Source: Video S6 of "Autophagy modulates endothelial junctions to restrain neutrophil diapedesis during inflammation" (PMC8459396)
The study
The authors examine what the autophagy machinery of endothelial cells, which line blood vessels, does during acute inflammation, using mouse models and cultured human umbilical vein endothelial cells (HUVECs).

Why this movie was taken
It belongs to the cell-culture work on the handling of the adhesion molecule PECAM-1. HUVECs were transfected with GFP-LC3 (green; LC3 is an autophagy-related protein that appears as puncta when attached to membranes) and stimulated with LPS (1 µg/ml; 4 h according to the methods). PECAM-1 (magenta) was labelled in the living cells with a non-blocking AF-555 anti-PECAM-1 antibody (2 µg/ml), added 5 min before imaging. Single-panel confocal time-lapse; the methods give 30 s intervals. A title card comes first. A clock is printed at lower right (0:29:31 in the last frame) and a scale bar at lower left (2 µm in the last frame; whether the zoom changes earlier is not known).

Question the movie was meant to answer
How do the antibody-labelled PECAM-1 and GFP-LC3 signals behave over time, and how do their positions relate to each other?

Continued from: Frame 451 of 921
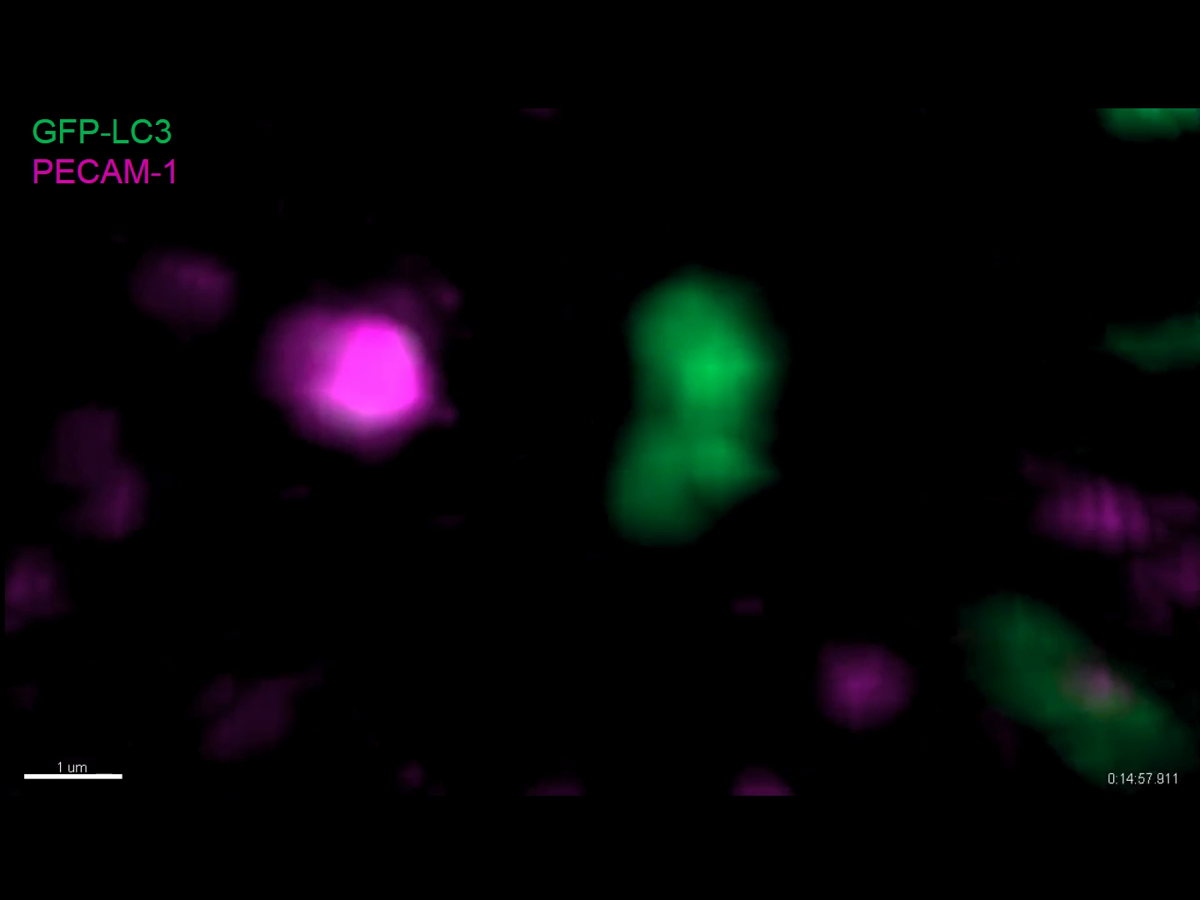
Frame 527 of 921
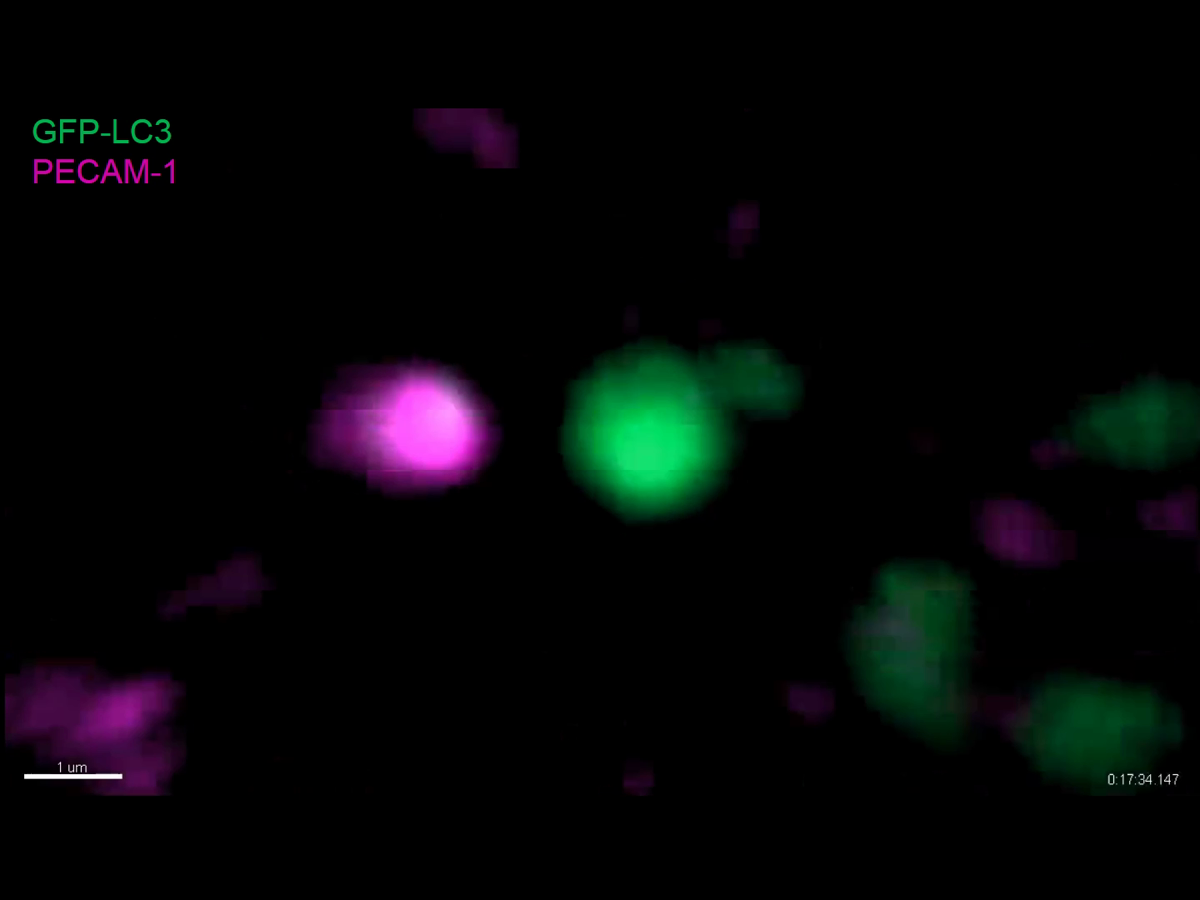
The large LC3 body and the brightest PECAM-1 carrier converge without touching, while the carrier goes on gaining LC3. Over roughly 2.5 min their edge-to-edge gap falls from about 2 µm to less than 1 µm, mostly in the last minute, as the two shift in opposite directions, so drift alone cannot explain it. Motors or a shared tether could do this, but earlier reversals mean chance approach remains possible.

LC3 signal over the carrier rises by about 1.7-fold across these six steps, while neighbouring PECAM-1 bodies show none. It covers the core and is often strongest on the flank toward the LC3 body. Because it builds while the two are still apart, conjugation of LC3 onto the carrier or delivery by small vesicles fits better than transfer by contact.

The LC3 body first contracts from its lobed shape to a compact sphere about 1.7 µm wide with roughly the same total LC3, so relaxation of a deformable membrane or tightening of clustered vesicles would fit. It then gains a small LC3 lobe that persists, unlike the earlier brief buds; faint PECAM-1 spots over the sphere come and go. The elongated central LC3 body seems to resolve into two bodies, one retaining only faint PECAM-1, consistent with separation of clustered vesicles.

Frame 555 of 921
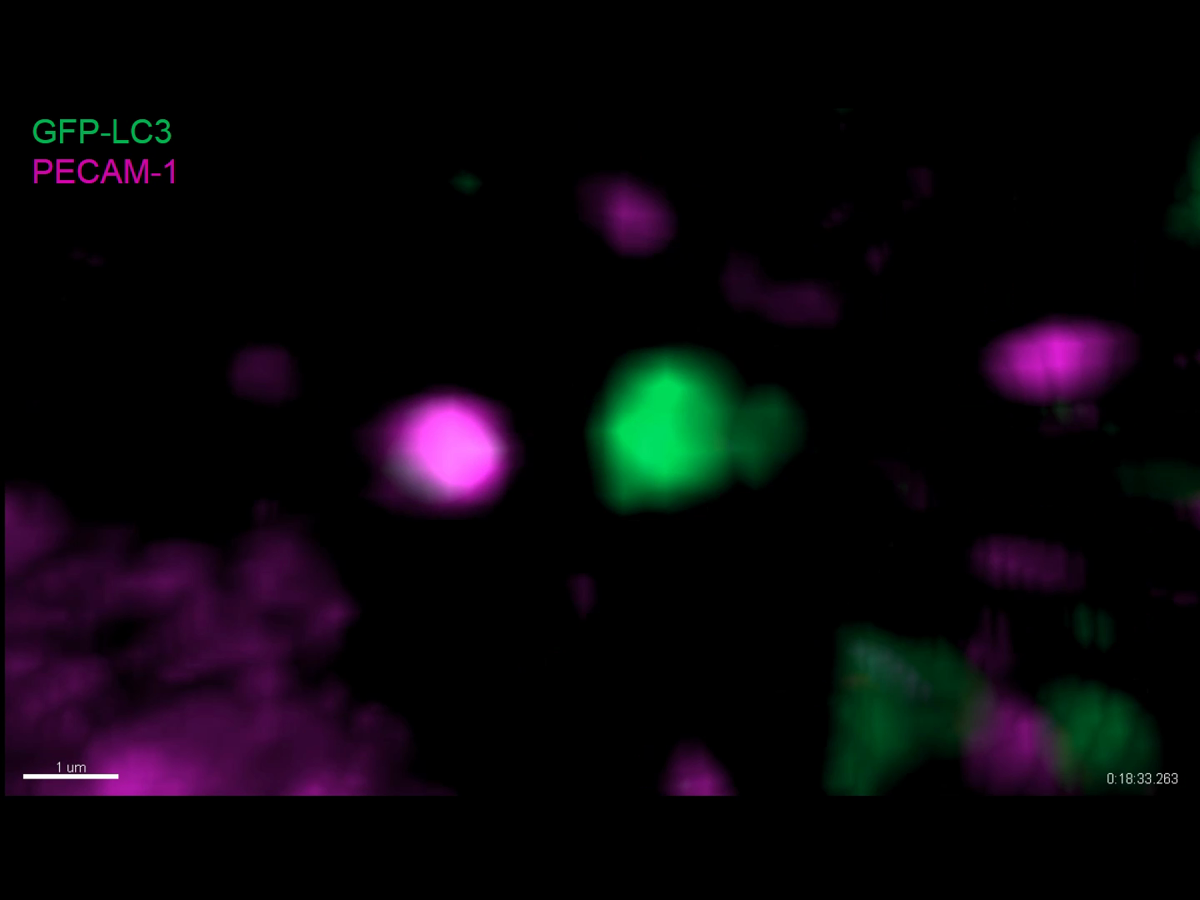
The LC3 body and the bright PECAM-1 carrier stop converging: over two abrupt steps their gap stays just under 1 µm while both shift slightly the same way. A loose tether or shared cytoplasmic drift would fit; active approach is less supported. The carrier's dim shoulder shrinks in the first step, leaving a faint projection, and a separate faint punctum lies on that side after the second. Release of a small PECAM-1 vesicle is possible, but the scission was not captured.

LC3 over the carrier shows no lasting rise here: it goes up slightly, then returns to its earlier level. It still covers the core, with a pale rim now on the flank away from the LC3 body, so the carrier probably bears LC3 over much of its surface with an uneven edge. A rim that faces away also argues against a bridge between the two. The LC3 body's lobe persists but shifts around it, favouring lasting attachment, while the body itself becomes less round.

The broad, mottled PECAM-1 area appearing in the last step resembles the earlier cell-overlap patches. It is probably surface membrane brought into view by ruffling or focal shift, since sudden mass delivery is unlikely.

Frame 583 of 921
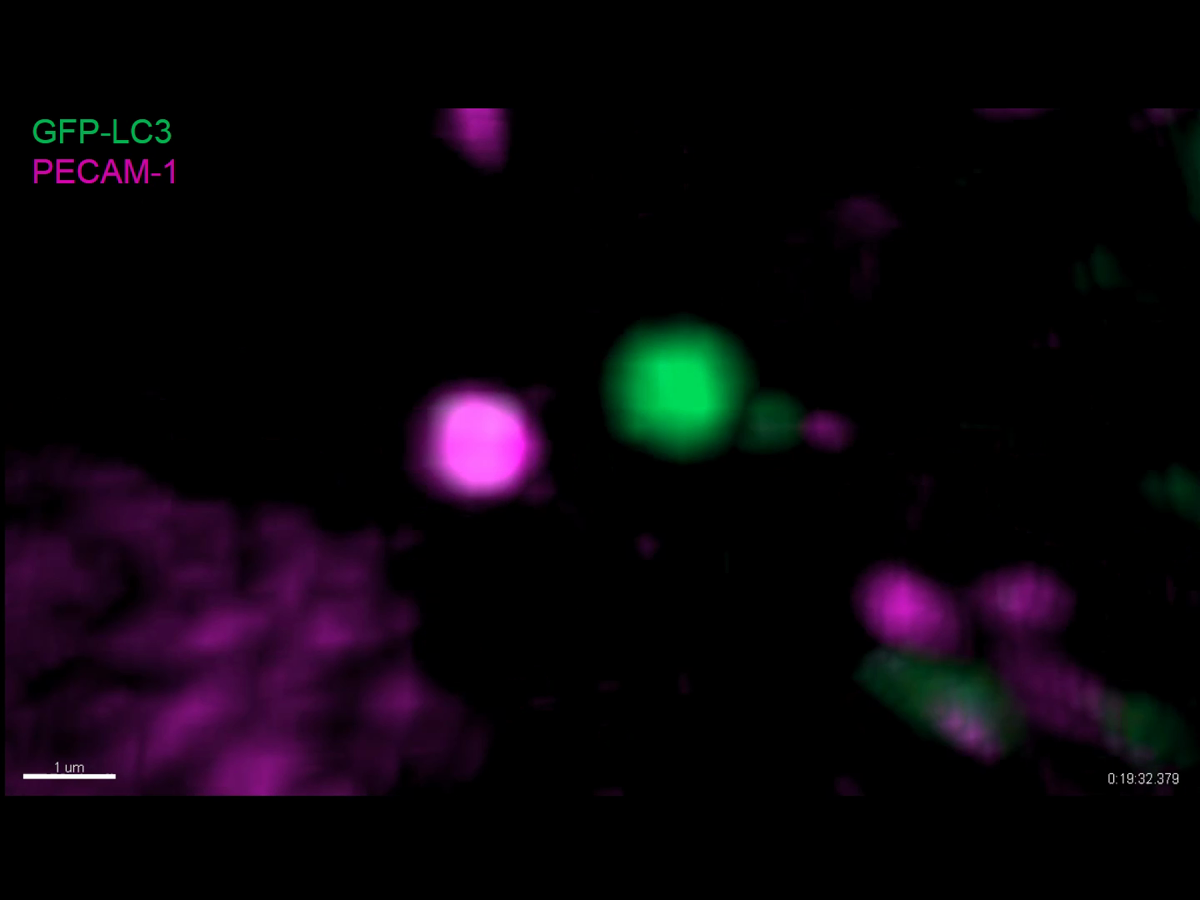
LC3-bearing membranes gain new PECAM-1 neighbours, while the bright PECAM-1 carrier and the large LC3 body remain close but separate. Their gap narrows to about 0.5 µm in the first of two abrupt steps, then reopens to roughly 0.75 µm, which fits loose confinement better than progressive docking. The LC3 body rounds into a sphere about 1.6 µm wide, as a deformable vesicle or relaxing cluster could. Its LC3 lobe persists, and a small PECAM-1 punctum abuts the lobe's outer end after the second step.

A bright PECAM-1 body probably moves about 2 µm, then just over 1 µm more, ending against the LC3 cluster. If it is one carrier, motor transport is plausible. PECAM-1 also overlaps the LC3 body there at both steps, but depth overlap remains possible.

The bright carrier regains a tail, then rounds up, while pale overlap again shifts around its rim. The faint punctum beside it is gone, so my suggested vesicle release remains unsupported.

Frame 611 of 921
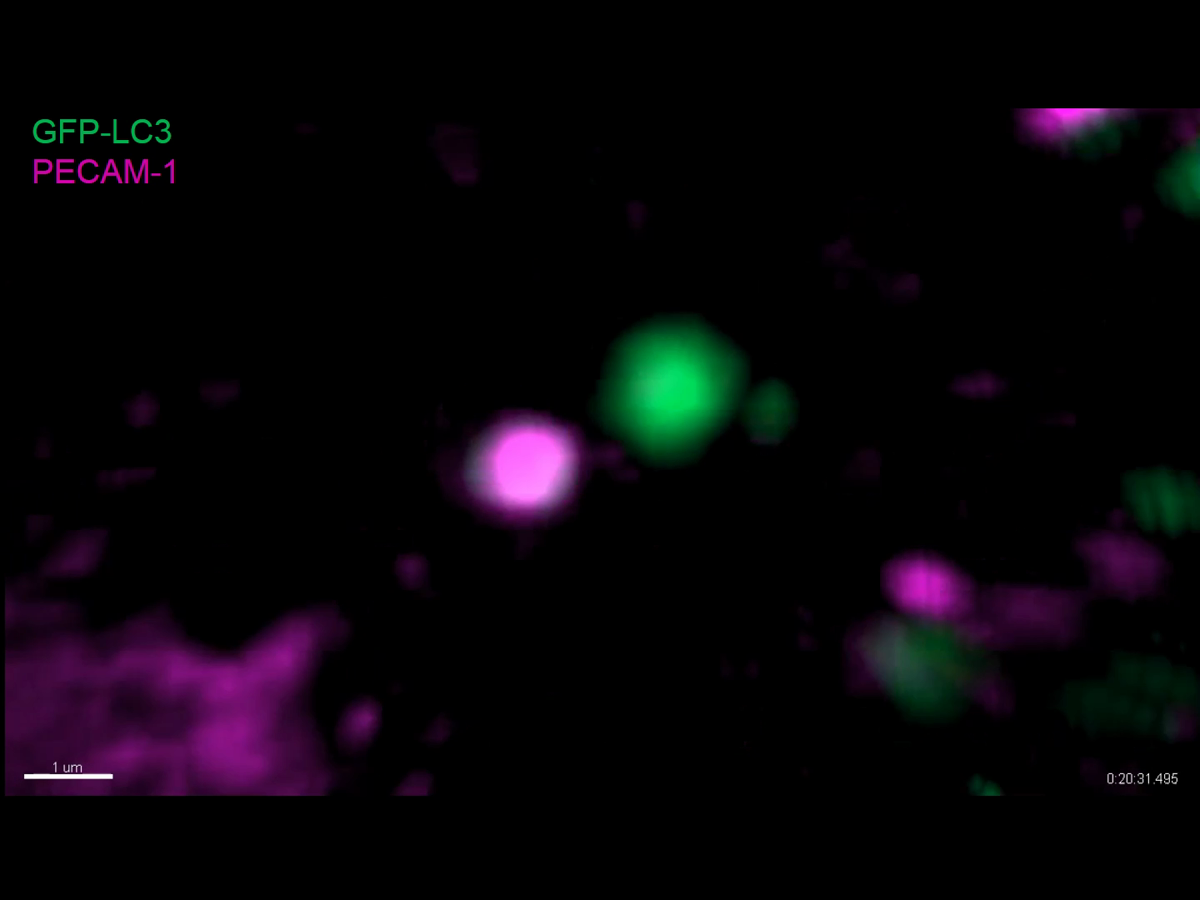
The bright PECAM-1 carrier and the large LC3 body draw closer again, to the smallest gap in this closer view, about 0.4-0.5 µm. In the first of two abrupt steps both shift toward each other; in the second the carrier moves about 0.5 µm and the LC3 body slightly away. A tether or motor could bring them together, but contact is still not shown, and faint PECAM-1 specks between them do not establish a bridge.

LC3 over the carrier jumps by about half in the second step and becomes nearly even around it, where after the first step it had been weakest on the flank toward the LC3 body. A coat is spreading over the carrier before the two meet, which favours conjugation in place over transfer from the large body.

The LC3 lobe ends as a nearly separate body, suggesting a tethered vesicle rather than permanent continuity. Its PECAM-1 neighbour overlaps faintly, then disappears, so that contact was brief. At the LC3 cluster, the PECAM-1 body stays attached or close while the LC3 body rounds up. The mottled PECAM-1 sheet recedes by over 1 µm, leaving scattered puncta. This fits a withdrawing ruffle or focal shift; the puncta could be membrane remnants or vesicles.

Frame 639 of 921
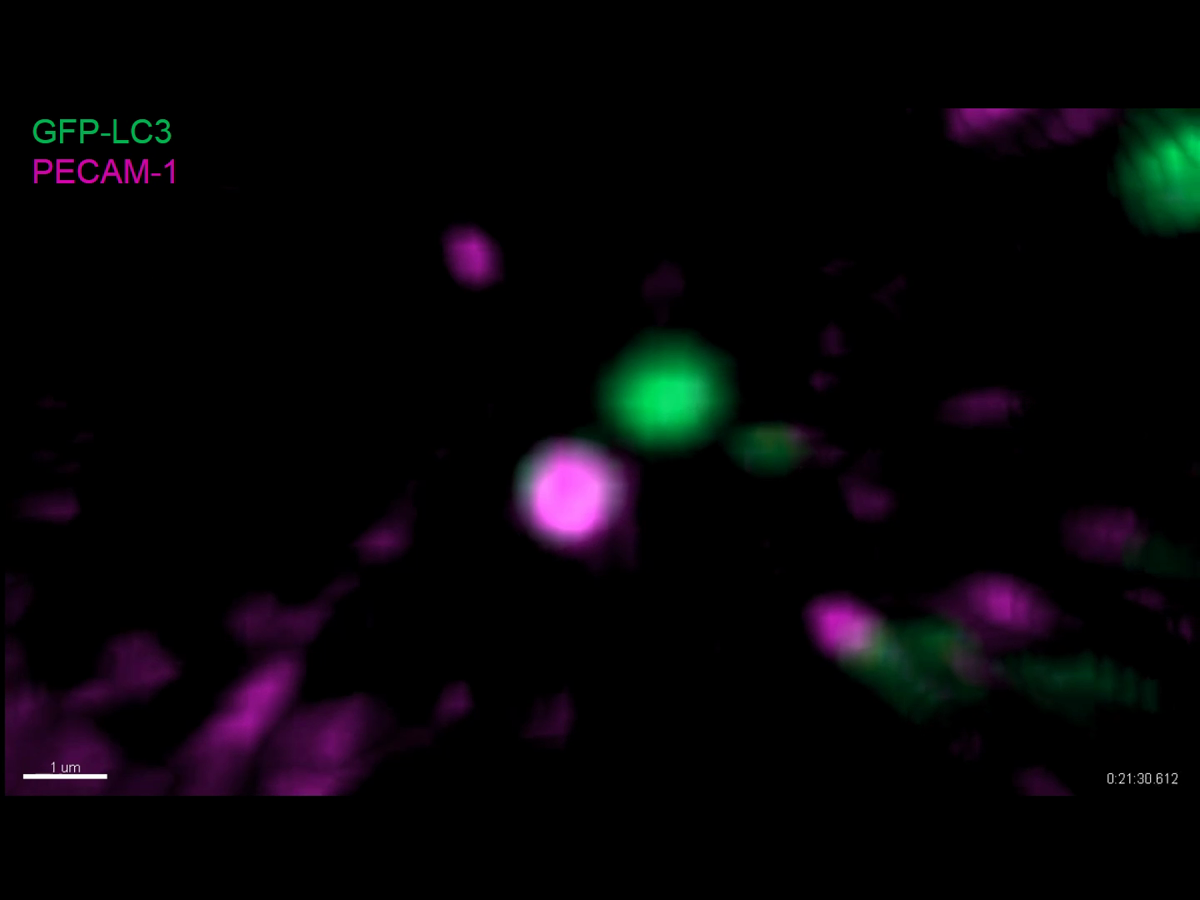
The bright PECAM-1 carrier reaches the edge of the large LC3 body, their closest approach so far. In the one abrupt step, the carrier shifts about 0.6 µm, partly toward the LC3 body and partly around it, while that body barely moves. Faint LC3 signal now spans the remaining 0.2 µm or so, near the optical limit, so contact is plausible. A tether or thin LC3-bearing membrane could join them, but blur between close neighbours would look similar. Both stay round and distinct, so this is at most docking, not fusion or engulfment. The carrier's pale overlap now also covers flanks nearer the LC3 body, making a broader LC3 coat somewhat more plausible.

The small LC3 lobe touches the body again and gains PECAM-1 overlap at its outer end, supporting a tethered vesicle with recurring PECAM-1 contacts. At the dim LC3 cluster, the LC3 body elongates and its PECAM-1 partner overlaps one end, consistent with persistent attachment. The PECAM-1 sheet breaks into strands and patches, continuing its withdrawal or loss from focus.

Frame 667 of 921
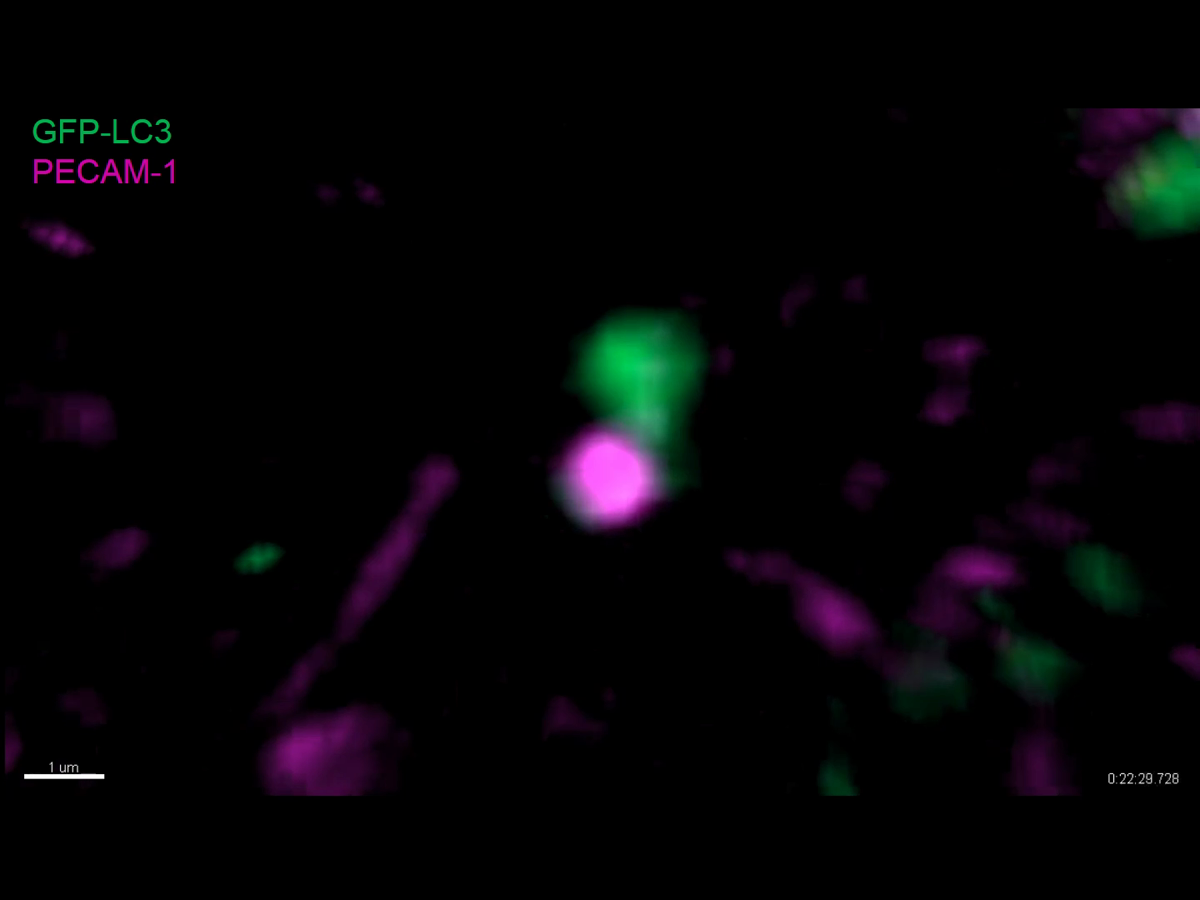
The large LC3 body and the bright PECAM-1 carrier now meet, and LC3-bearing membrane then extends along the carrier's flank. In the first of two abrupt steps their edges come together while both remain round. In the second, the LC3 body stretches to about 2.3 µm, and its extension overlaps the carrier's near side and continues beside it. The small LC3 lobe, which had swung into the angle between them, is no longer separate, so it has probably joined the body or become part of this extension. Pale overlap within the extension suggests some PECAM-1 there, making docking with membrane exchange or partial wrapping plausible. The carrier stays compact and bright, so neither fusion nor enclosure is shown, and depth overlap remains possible.

At the dim LC3 cluster, LC3 resolves into several bodies, while the PECAM-1 partner stretches a tail and largely loses overlap, weakening the case for persistent attachment. The receding PECAM-1 sheet leaves a strand over 3 µm long, perhaps a membrane fold, retraction fibre or tubule.

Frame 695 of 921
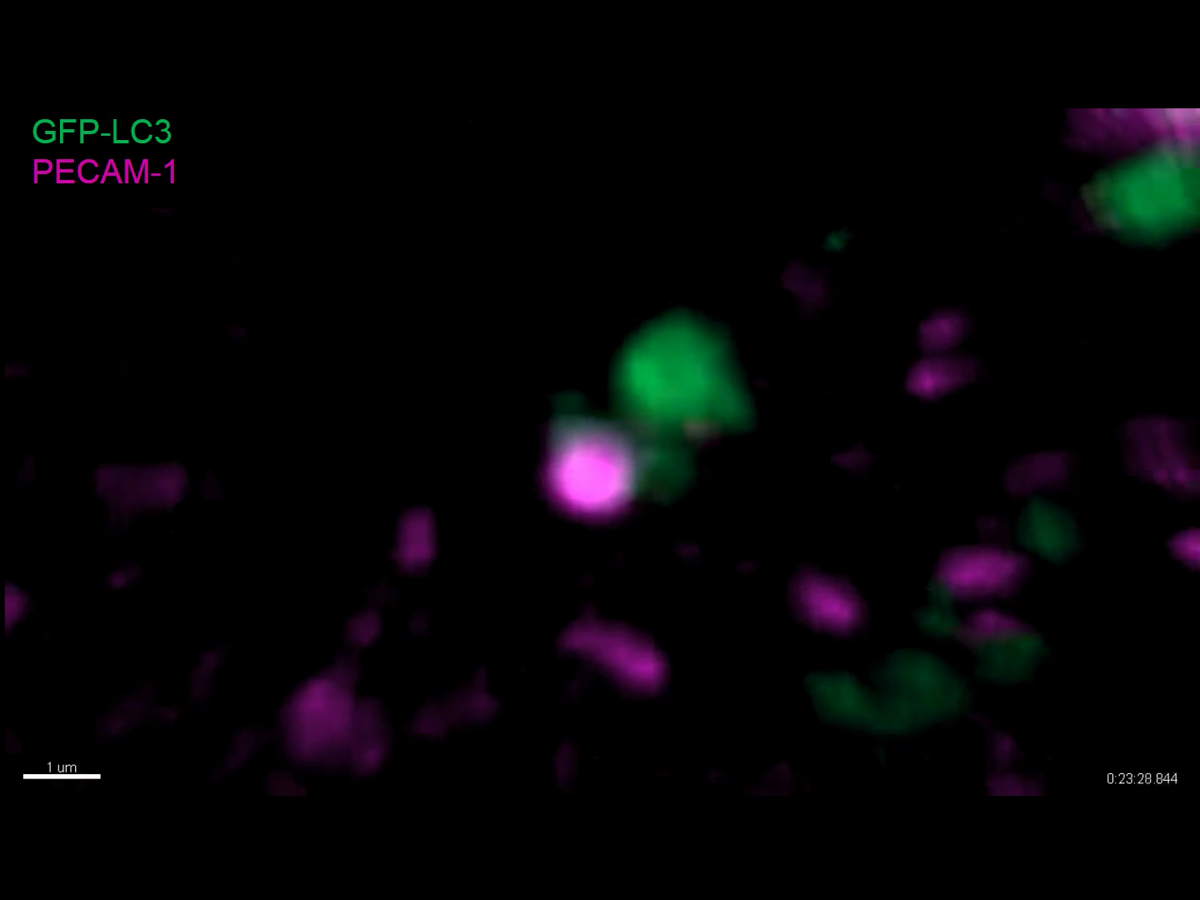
The LC3-bearing extension stays beside the bright PECAM-1 carrier but resolves into a nearly separate dim lobe, about 0.8 µm wide, as the main LC3 body draws slightly away. In the first of two abrupt steps the extension persists along the carrier's flank but loses most of its pale overlap, weakening my suggestion that PECAM-1 had entered it. In the second, the lobe touches the carrier's side and a smaller LC3 patch appears on another flank, with pale overlap between them. A tethered vesicle, perhaps the earlier lobe, or membrane left after partial separation would fit. LC3 now borders the carrier on more than one side, consistent with patchy recruitment or early wrapping, but the carrier remains compact and bright, so enclosure and fusion are not shown.

The long PECAM-1 strand breaks into beads, then shorter pieces, as a fragmenting tubule or a retraction fibre leaving focus could. The dim LC3 bodies regroup into a lobed structure about 2 µm long; their former PECAM-1 partner loses its tail and remains apart.

